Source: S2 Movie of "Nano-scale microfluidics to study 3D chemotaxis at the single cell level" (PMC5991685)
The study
The authors build a microfluidic chip whose small chambers can be coated or filled with collagen gel and given a diffusion-based chemokine gradient, and use it to follow single mouse immune cells.

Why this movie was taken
It sets a 2D and a 3D environment side by side under similar gradients of the chemokine CCL19. The cells are dendritic cells grown from C57BL/6 mouse bone marrow and matured with LPS. Left panel: surface coated with fibronectin (100 µg/mL), 2D. Right panel: collagen gel (1.7 mg/mL), 3D. The white wedge marks the CCL19 gradient (maximum 5 µg/mL), with its wide end, at the top, the high side. The image appears to be transmitted light, with no fluorescent marker stated. Coloured lines are tracks of individual cells; colour only tells cells apart. Cells were tracked for 120 min; the methods give one image every 20 s. There is no clock or scale bar; the chamber is 1700 µm long and 230 µm wide. It can be partitioned into three compartments by two valves.

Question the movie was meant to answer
How do dendritic cells move in a CCL19 gradient, and do their movement or shape differ between the coated surface and the gel?

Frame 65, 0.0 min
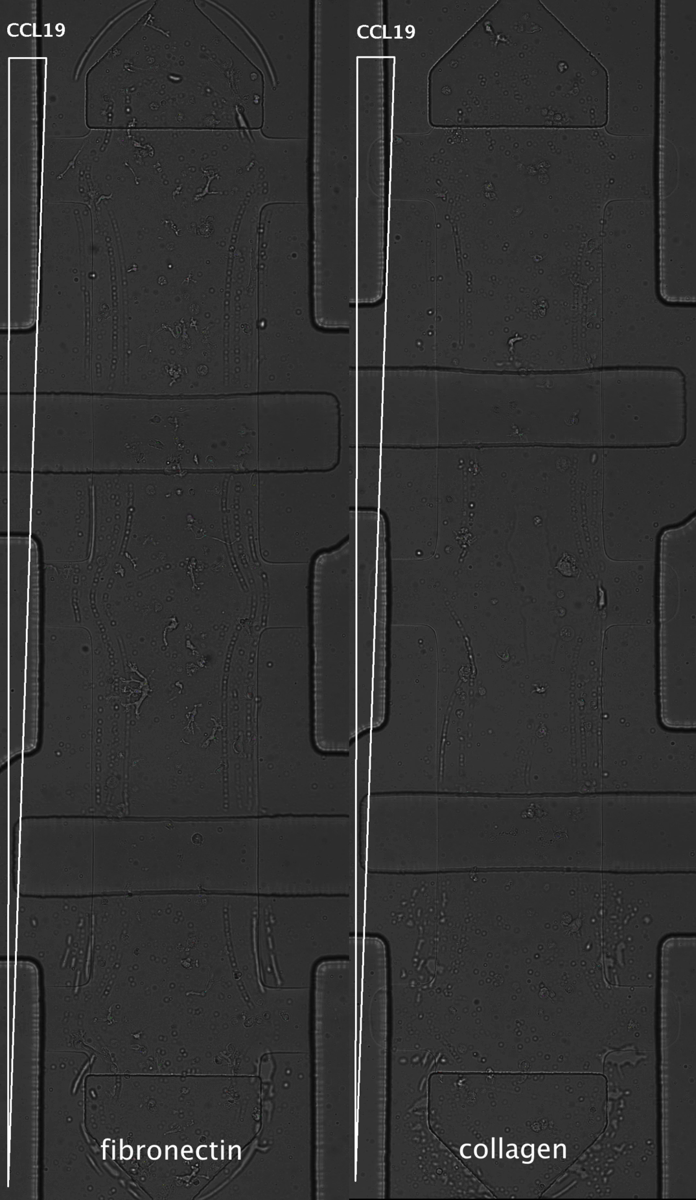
These are dendritic cells, the immune sentinels that carry antigen from tissue to lymph node. LPS has matured them, which in other work raises the receptor CCR7. CCL19 binding to CCR7 signals through Gi proteins to polarise actin, pushing out a leading edge toward the source while myosin II contracts the rear. On fibronectin, cells can grip through integrins and convert actin flow into traction; in a collagen mesh, dendritic cells are known to move largely without integrins, squeezing through pores by protrusion and contraction, with the nucleus the hardest part to pass. The experiment asks whether the same kind of gradient, highest at the wedge's wide end, drives different shapes and paths in these two settings.

At the start, cells lie scattered along both chambers rather than gathered at the CCL19-rich end. On fibronectin, many are irregular and branched, some in clusters, so they have already attached and extended protrusions, often in several directions. In collagen, fewer cells stand out; some look compact, while one near the upper valve is elongated and bent, probably already working between fibres. The beaded rows of small round bodies along the walls are probably droplets, not cells. No tracks exist yet, so shape alone cannot reveal direction or chemotaxis.

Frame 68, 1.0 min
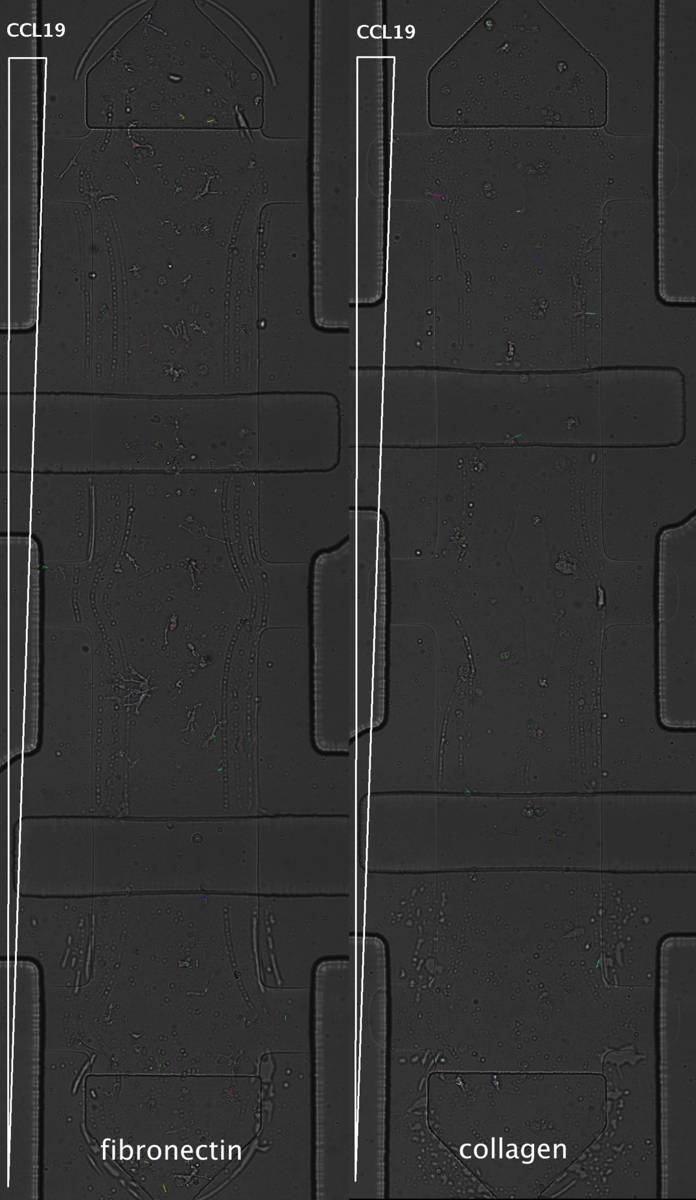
In collagen, the elongated dendritic cell beside the upper valve is reshaping faster than it travels. Within a minute it withdraws its hooked upper end, straightens along the chamber's long axis and becomes shorter and knobbly. Its body shifts slightly away from the CCL19-rich end, if it moves at all. Rapid actin turnover with myosin-driven contraction could do this as the cell pulls a protrusion out of one pore and tries another, though neither the proteins nor the fibres are visible here.

On fibronectin, the branched cells and the large cluster change their outlines only modestly and stay in place, as expected if their adhesions hold several arms at once.

The first tracks are short, and some run across the gradient. A cell can probe sideways before committing to a direction, so one minute cannot separate chemotaxis from random movement. The sideways track among the wall droplets in collagen may be a tracking error.

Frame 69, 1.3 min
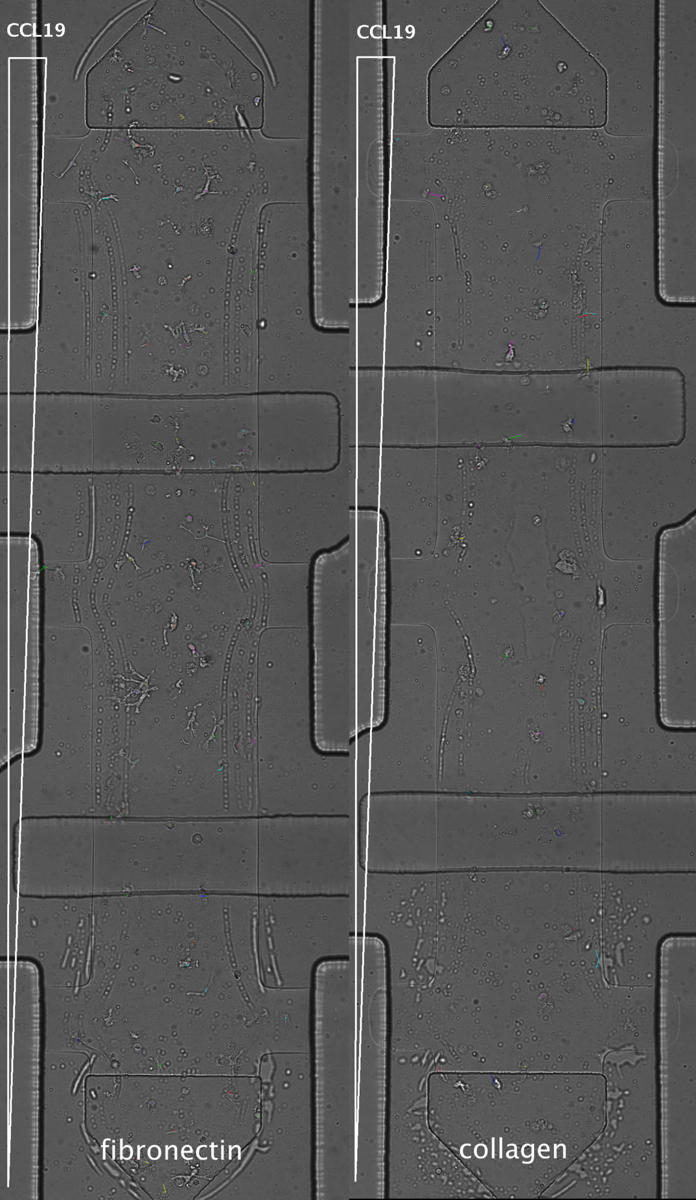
The dendritic cells hold their positions over this single 20-second step, which is too short for much locomotion. In other work, mature dendritic cells crawl at several micrometres per minute, so even a moving cell would advance only a few micrometres, a fraction of its length.

On fibronectin below the lower valve, a thin cell keeps two arms at roughly right angles, and its multi-armed neighbours keep their outlines. Probably adhesions under several protrusions are sharing the tension, so no single front has yet won; CCL19 would have to bias that competition before the body could follow.

In collagen, the cell beside the upper valve stays compact and knobbly, so its earlier retraction has not yet been followed by a clear new protrusion toward the CCL19-rich end. The brighter image makes faint cells easier to see, and more tracks now appear, but neither shows that cells have become more motile or found the gradient.

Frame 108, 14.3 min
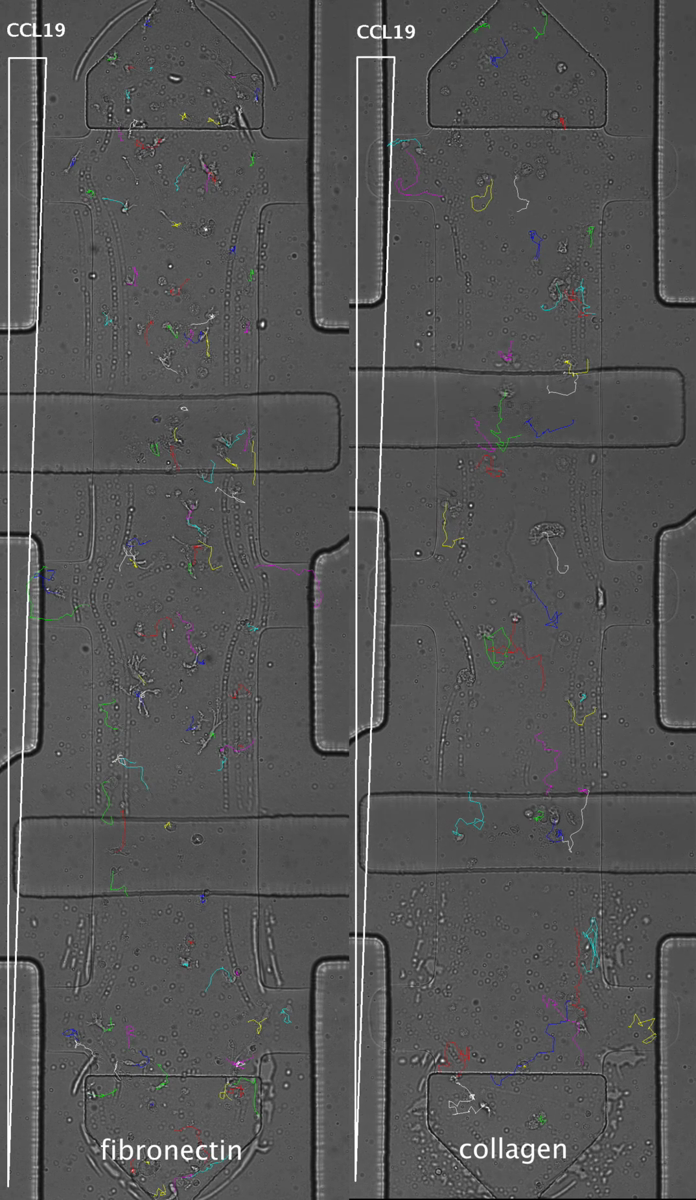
Many dendritic cells in collagen have switched from reshaping in place to travelling, and they steer by repeated turns. One near the upper side opening crawls sideways, then swings up the CCL19 gradient; another beneath the upper valve zigzags, then climbs beneath it at several micrometres per minute, estimated from the chamber width. Between the valves, a cell advances behind a broad fan-like front, its path trailing toward the low side. Probably branched actin spreads this front while contraction brings up the rear, with CCR7 signalling biasing which front survives. Other cells loop or stay local, including the knobbly cell above the upper valve, so the attraction is at best partial.

On fibronectin, most tracks remain tighter scribbles, and the large branched cluster changes its arms more than its position. Adhesions are probably still restraining these cells, although some travel farther. The contrast is in displacement so far; neither population has accumulated at the CCL19-rich end.

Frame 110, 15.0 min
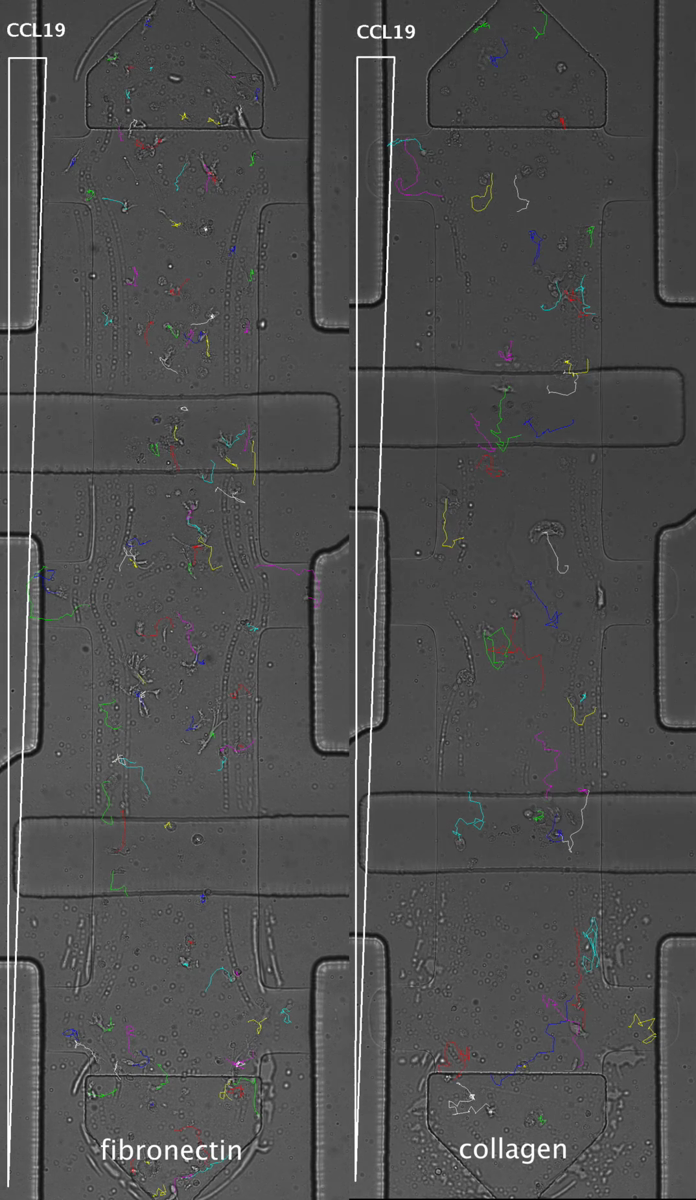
The dendritic cells mostly keep the polarity they already had. Forty seconds is long enough for a front to reshape but too short for most bodies to advance visibly.

The clearest case is the fan-fronted cell between the valves in collagen. Its broad front persists and looks more arched, like an umbrella over a narrower rear, and still faces the CCL19-rich side, with at most a slight advance. A front this stable suggests that actin assembly is being renewed across its whole width, with the sides perhaps held back by fibres or by slower local assembly. CCL19 may help maintain that direction, but an already polarised cell can also persist without guidance.

On fibronectin, the branched cells and large cluster keep several arms and barely shift, so no single front has clearly taken over. The collagen image darkens, so faint cells becoming harder to see does not mean they have left. Neither population shows new accumulation toward CCL19.

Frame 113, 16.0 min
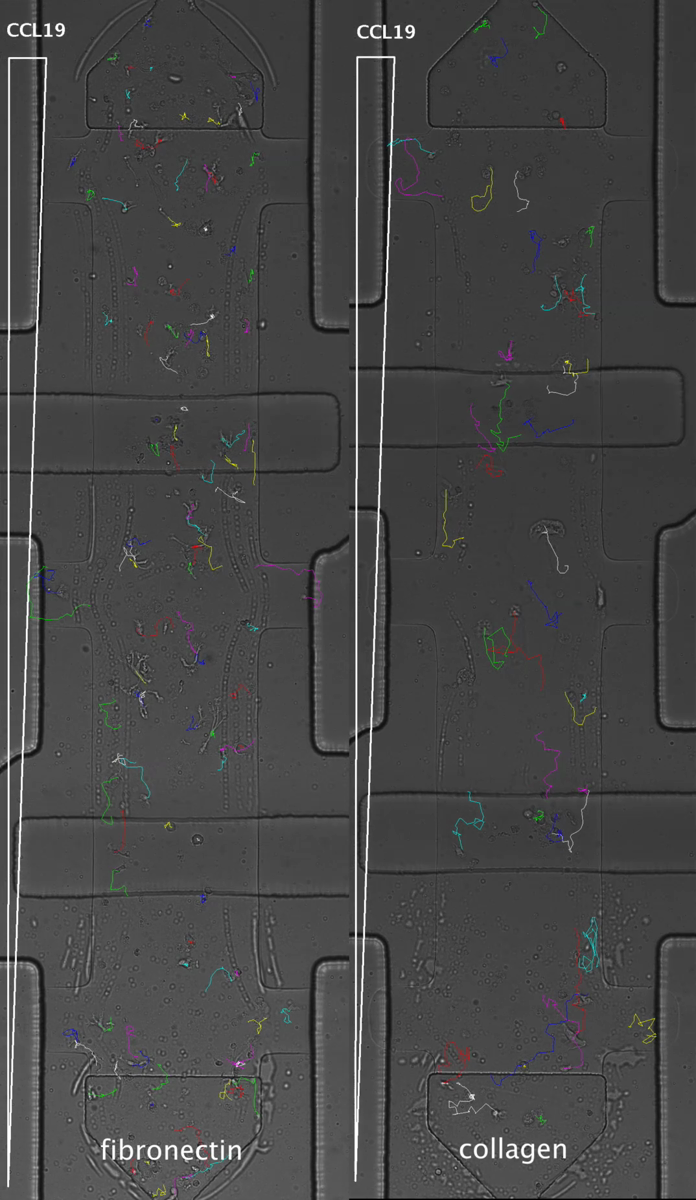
Two dendritic cells in collagen are turning polarity into progress toward CCL19, and they do so gradually rather than in one jump. A cell near the wall below the upper valve extends its nearly straight track up the gradient, by roughly ten micrometres or more in the minute, judged from chamber width. The fan-fronted cell nearby moves much less: its front stays broad and flattens a little, while the body edges forward at most. Advance therefore need not match front size. Probably the first cell has a passable route, while the second spreads actin-driven protrusion across several pores and waits for its rear and nucleus to follow. CCR7 signalling would favour both headings, but persistence alone could too.

On fibronectin, cells around the lower valve rearrange small arms, with almost no body displacement, consistent with adhesions still dividing the pull. The populations remain scattered, so these individual climbs do not yet demonstrate collective chemotaxis.

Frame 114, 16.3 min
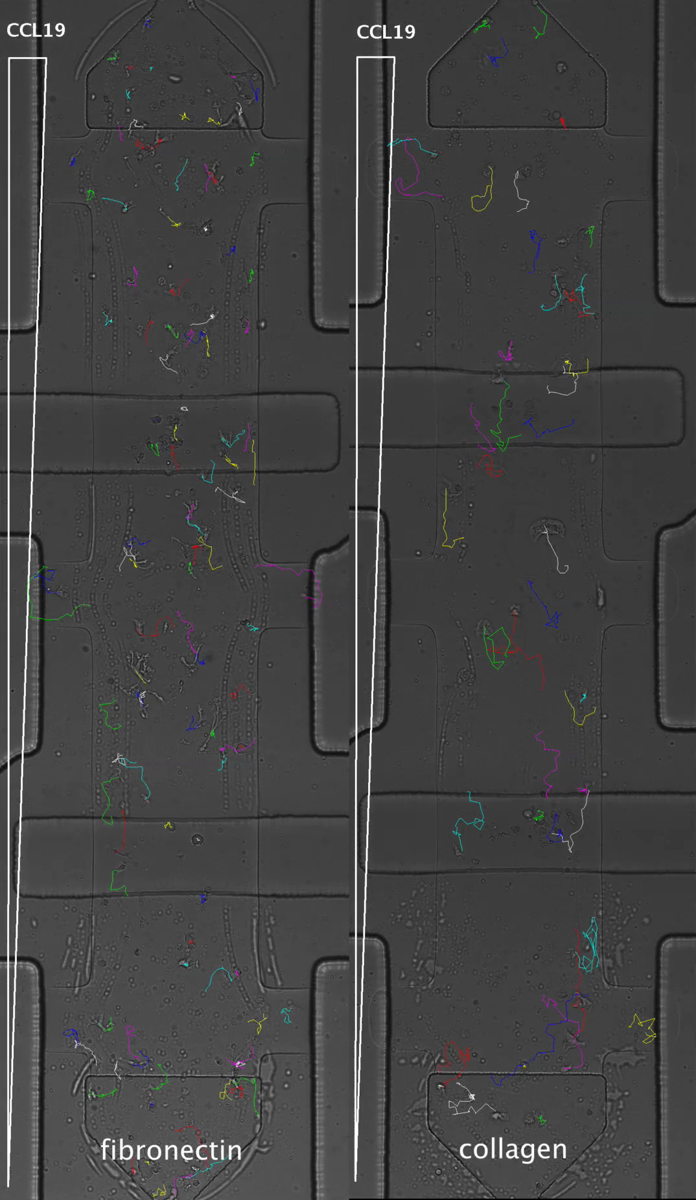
The dendritic cells mostly keep their positions and shapes, as expected over one 20-second step. The fan-fronted cell in collagen holds its broad front, and the climber near the wall below the upper valve barely advances, so its progress looks intermittent rather than steady.

The clearest candidate for movement is the collagen cell that climbed beneath the upper valve. It now lies against the valve's high-CCL19 edge, and its track bends slightly sideways while still heading up the gradient. Its body is spread across the direction of travel, with a ragged front and a shift of only a few micrometres at most. Probably actin is probing several neighbouring pores, and a small lateral detour lets the cell use whichever one yields; CCR7 signalling need only bias the choice. Such a small turn could also be tracking error.

On fibronectin, the branched cells and large cluster show no clear displacement, so this interval adds nothing to the 2D–3D comparison.

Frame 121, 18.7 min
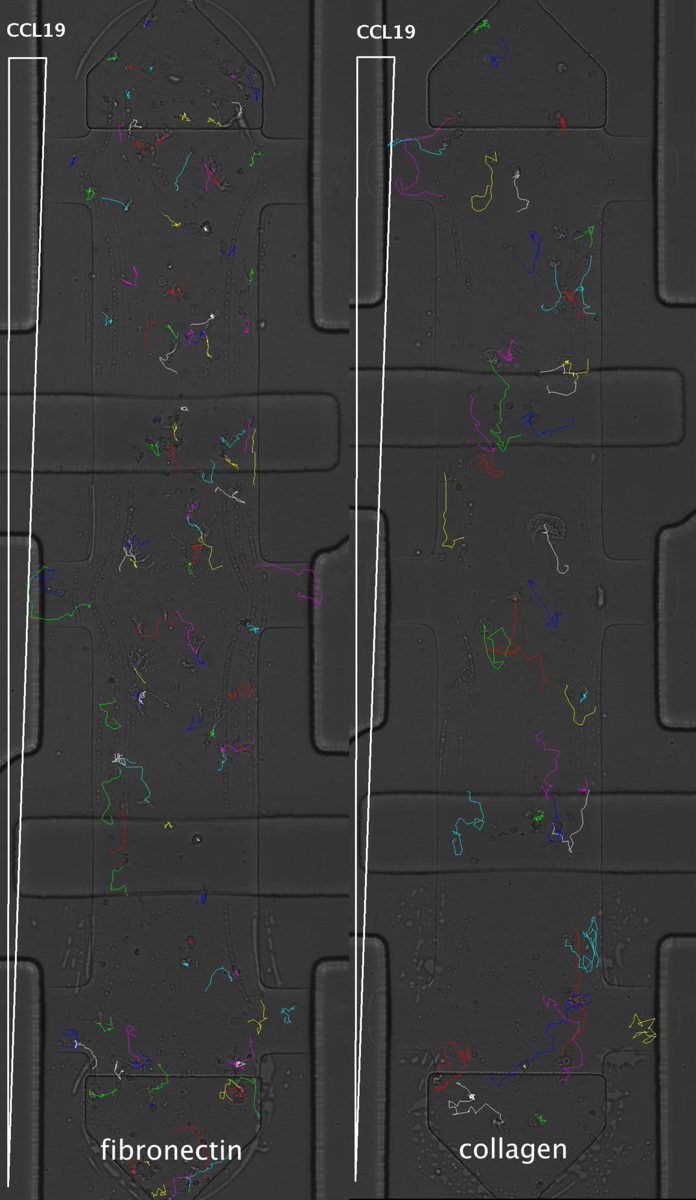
Several dendritic cells in collagen are advancing toward CCL19 at once, so the climbing is no longer confined to one or two cells. The climber near the wall below the upper valve adds roughly 15 µm to its straight path, judged from chamber width. A cell midway between the valves climbs by a similar amount, as do at least two above the upper valve. Their fronts probably keep finding passable pores while contraction brings the rear along, at several micrometres per minute. That this happens in separate parts of the gel favours a shared CCL19 bias over each cell's own persistence, but some neighbours still turn sideways or stay local.

The fan-fronted cell advances little and its front looks narrower and more domed. It may be withdrawing the sides of its protrusion to concentrate on fewer pores.

On fibronectin, cells around the lower valve barely move, consistent with adhesion still restraining them. A few tracks there have disappeared, which shows lost tracking rather than cells leaving.

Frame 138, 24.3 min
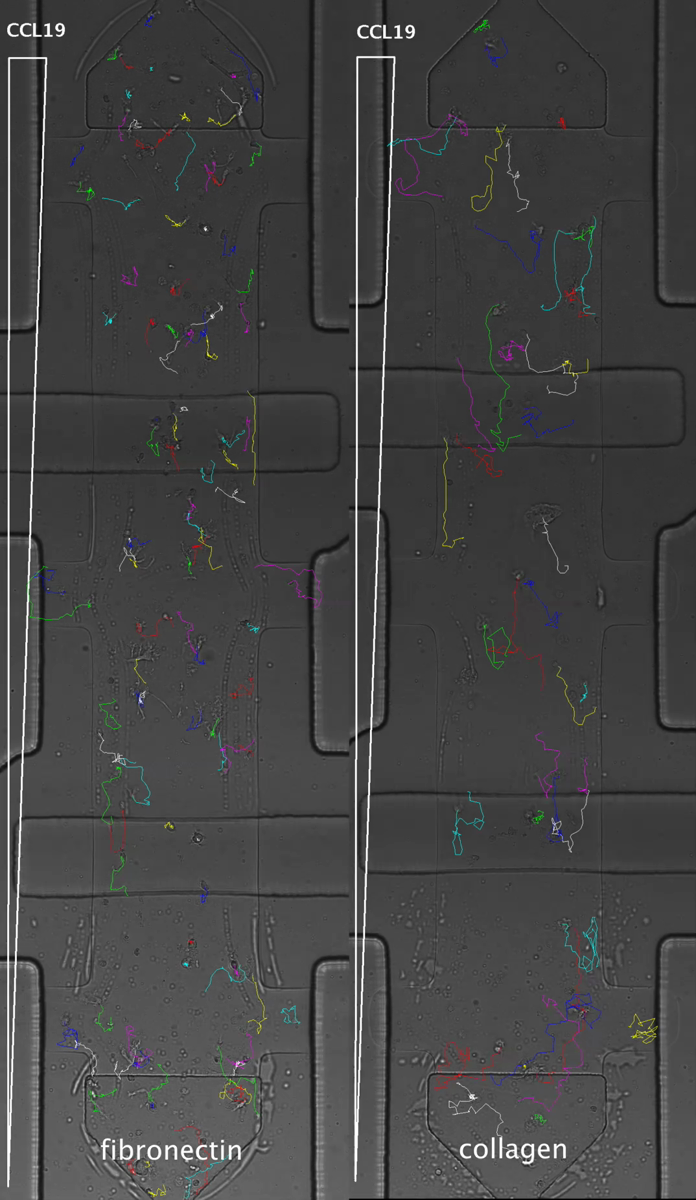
Dendritic cells in collagen are now sustaining runs toward CCL19, and the fastest are picking up speed. The cell that climbed beneath the upper valve has left the valve behind, adding roughly 70 µm, judged from chamber width. The climber near the wall below it, and a neighbour crossing the valve, each gain about 50 µm. That is about 9–12 µm/min, so their protrusion and rear contraction are probably well coupled along passable routes. One cell above the valve still runs mainly sideways, and others stay local.

The fan-fronted cell gains far less ground; its front remains broad and becomes more ragged. My suggestion that it was concentrating its protrusion now looks less likely; it still seems to be probing several pores.

On fibronectin, the same bias is emerging at lower speed. Eight track segments climb more than 20 µm and none descends that far, against thirteen and one in collagen; a cell along the wall at the upper valve gains about 50 µm. Many neighbours still shuffle, probably held by competing adhesions. Both chambers turning toward CCL19 together suggests that a shared cue has become readable, probably a gradient still building, in addition to any effect of the surface.

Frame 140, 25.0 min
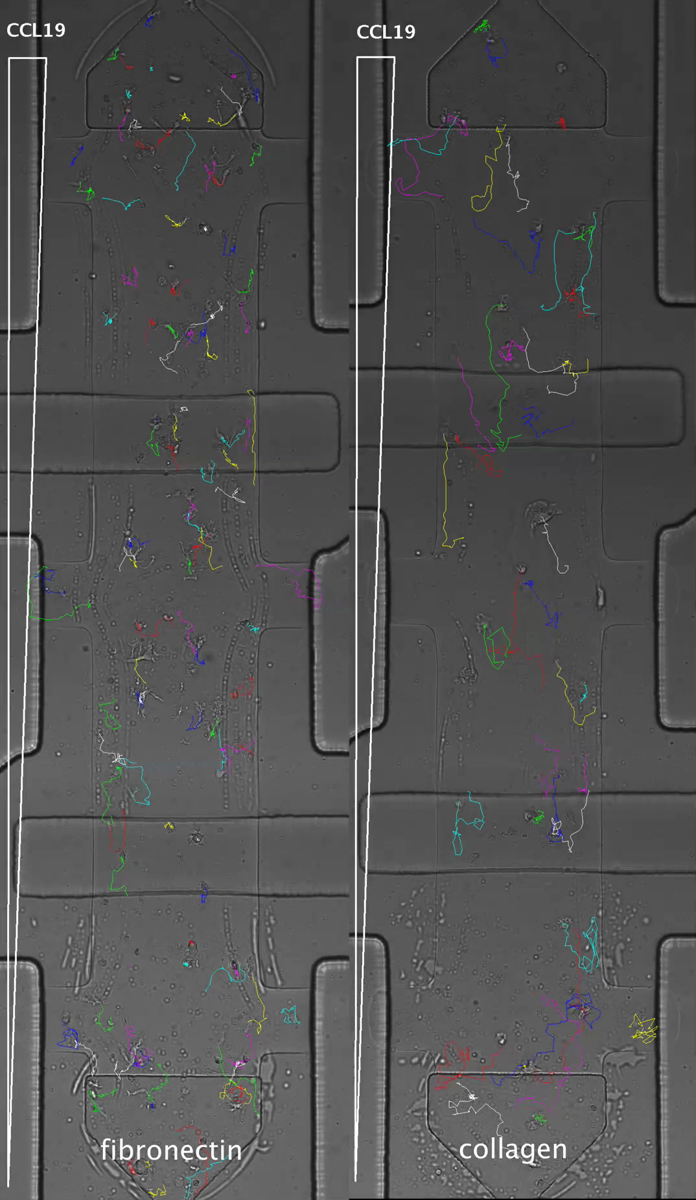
The dendritic cells in collagen are climbing intermittently, and over these 40 seconds the fastest runner has almost stopped. The cell that left the upper valve behind makes no clear further gain toward CCL19. Its compact, ragged body lies slightly to one side of its track, which hooks sideways. Probably it has met a tighter region and is testing neighbouring pores while its nucleus and rear catch up, although so small a turn could be tracking error. The speeds I gave earlier are therefore averages over runs and pauses.

Midway between the valves, another cell continues up the gradient by perhaps 5–10 µm, so the pause is local rather than a shared loss of the CCL19 cue. The fan-fronted cell keeps its broad, arched front without a clear advance, consistent with actin assembly continually renewing that edge.

On fibronectin, the branched cells barely shift, so the 2D–3D comparison is unchanged.

